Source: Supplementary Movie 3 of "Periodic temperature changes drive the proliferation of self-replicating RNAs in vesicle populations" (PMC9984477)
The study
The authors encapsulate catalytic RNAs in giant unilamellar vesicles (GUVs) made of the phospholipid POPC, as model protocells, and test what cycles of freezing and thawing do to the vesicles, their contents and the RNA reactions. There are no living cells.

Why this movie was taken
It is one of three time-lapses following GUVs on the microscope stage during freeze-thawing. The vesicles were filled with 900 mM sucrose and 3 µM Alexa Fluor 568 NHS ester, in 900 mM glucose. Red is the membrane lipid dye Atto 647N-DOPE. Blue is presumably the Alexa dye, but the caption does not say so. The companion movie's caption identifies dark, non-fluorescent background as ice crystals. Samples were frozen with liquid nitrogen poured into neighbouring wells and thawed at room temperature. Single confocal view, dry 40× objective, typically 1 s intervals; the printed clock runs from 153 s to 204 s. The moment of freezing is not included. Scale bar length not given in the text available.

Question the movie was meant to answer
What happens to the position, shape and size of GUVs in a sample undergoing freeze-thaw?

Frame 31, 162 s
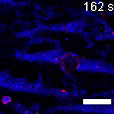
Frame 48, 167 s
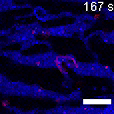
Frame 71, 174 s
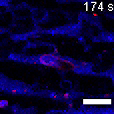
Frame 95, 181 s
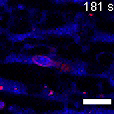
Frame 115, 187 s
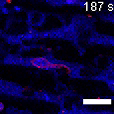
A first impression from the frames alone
GUV translocates through an ice-lined channel in two steps: the front goes first, the pinned rear recoils later. Frames: after 162 s the leading side of the GUV moves along the channel while its rear moves only with the drifting ice. The vesicle becomes lobed, then a spindle, then a body with a hooked tail. The tail shortens between 196 and 198 s and a round ring remains. Knowledge: a fluid bilayer can be drawn into a neck or tether if it has spare area, and will recoil when released. Inference: one end was held by ice, flow or pressure loaded the front, and local melting released the rear. Freeze-thaw would then move a protocell by a load-and-release cycle without dividing it. The background predicts neither the polarity nor the delay of about 20 s between most of the front's advance and the rear's release.

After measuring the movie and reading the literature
Vesicle's rear stays with ice, then recoils
In a partly frozen sample, one lipid vesicle moved its front along a liquid gap between ice crystals while its rear stayed put relative to the ice for about 20 more seconds, then snapped forward within two seconds, just after the blocked channel behind it reopened.

What cannot be tested comes first: this is one vesicle, in one optical plane, with no temperature record, and neither a grip on its rear nor the force on its front was measured. The timing itself is clear.

A vesicle in a liquid gap between ice crystals went from round to lobed, spindle-shaped, tailed and round. After subtracting ice drift, its front advanced about 16 px (5.7 µm), mostly between 167 and 177 s, then stopped. Its rear stayed with the ice until 196 s and then moved about 21 px (7.6 µm) in two scans. Ice banks above and below the vesicle give the same answer. The membrane outline is continuous, one scan catches the half-retracted tail, and no fragment is left in plane.

The first reader proposed that ice held the rear and melting released it. That is partly supported. As the front advanced, the channel behind the vesicle was closing (liquid fraction 0.75 to 0.13). It stayed nearly shut until 193 s, reopened at 194-196 s, and recoil was seen at 197 s. Among 25 windows across the field this one changed most, by 0.57 against 0.27 for the next. Specks ahead of the vesicle moved the same way, faster early than late.

Three measurements count against a simple clamp. The tail tip bordered liquid throughout. The ice over the tail had largely gone about 8 s before recoil. Most of the field melted at about the same time. The rear could be looped round an ice bump, held out of plane, or freed by flow returning through the reopened channel. I favour loading by flow and squeezing followed by release and membrane recoil, at about 60%. 'Translocation' means one vesicle diameter here.

Neither other movie shows the timed sequence (0 of 2). Movie 2 has a similar body and tail, but the vesicle ruptures and focus is lost. Movie 1 has no ice channels.

The source paper pictures these stages in Supplementary Figure 17d and calls them extrusion through ice channels. The parts I read do not describe the fixed rear, the delay, the recoil or the channel reopening. Microfluidic traps are known to squeeze and release vesicles, which round up again. This is therefore a new setting for familiar membrane mechanics.

The authors call this membrane loss. Here the tail appears to rejoin the body and the final ring is smaller but brighter, while total red in the slice falls at the end. Stacks of several vesicles would settle it.

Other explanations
1) Reopened channel restores flow or pressure and pushes an unpinned or weakly attached tail (about 20%): FOR, reopening behind the vesicle is the strongest local change and immediately precedes recoil. AGAINST, a tail shortening at 3-4 µm/s onto a rounding body also fits membrane tension, and no flow is measured behind it.
2) Simple extrusion through a narrow gap, as the authors state (about 12% as the whole explanation): explains shrinking rear lobe and growing front lobe, not a rear end fixed to ice for over 30 s and sudden recoil.
3) Two vesicles, or tail leaving the plane (about 6%): AGAINST, continuous outline and a half-length stub at 197 s, integrated red 17.5k then 18.2k at 196 and 197 s. FOR, single plane, and integrated red drops to 15.0k at 198 s.
4) Drift or focus artefact (about 2%): AGAINST, same result with upper and lower adjacent banks.
Tail pinched off and lost (a rival on fate, not on timing): AGAINST, it shortens towards the body and fitted-ring red goes 65, 77, 85, 96 at 195-198 s. FOR, integrated red falls from about 18k to 13-16.5k.

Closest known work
Nearest: PMC9984477 (source, opened in part with supplements): same vesicle, stages pictured and called extrusion through ice channels. Left as new: the front/rear timing relative to ice, the roughly 20 s delay, the recoil, and its order after channel reopening. PMC7756778 (opened, passages): GUVs squeezed in microfluidic traps become spherical within a minute of release, excess membrane stored as tubules in controls; same load and release, no ice. PMC7875999 (opened, passages): cryo-confocal oil droplets meeting an ice front, larger ones elongate; no membrane, no thaw recoil. PMC13639342 (opened, passages) and PMC13737446 (opened, no passage matched; abstract only seen): population freeze-thaw of GUVs. PMC3211838 (not opened, abstract only): lipid nanotubes pulled from vesicles.

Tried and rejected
Tip frozen in ice in this plane: not supported, since tip and pocket stay liquid. Recoil tied to melting only beside the rear: narrowed, because most of 25 windows melted together. Membrane loss or retention from integrated red: 12-16k before, 17-19k stretched, 13-16.5k after; too plane-dependent. Lumen/outside blue ratio: outside is partly ice. Wide lower ice band as reference: replaced by adjacent banks. Automatic edges in speck-corrupted scans: not used. Ten literature searches, which match only titles and abstracts, found no recoil of a vesicle from ice.

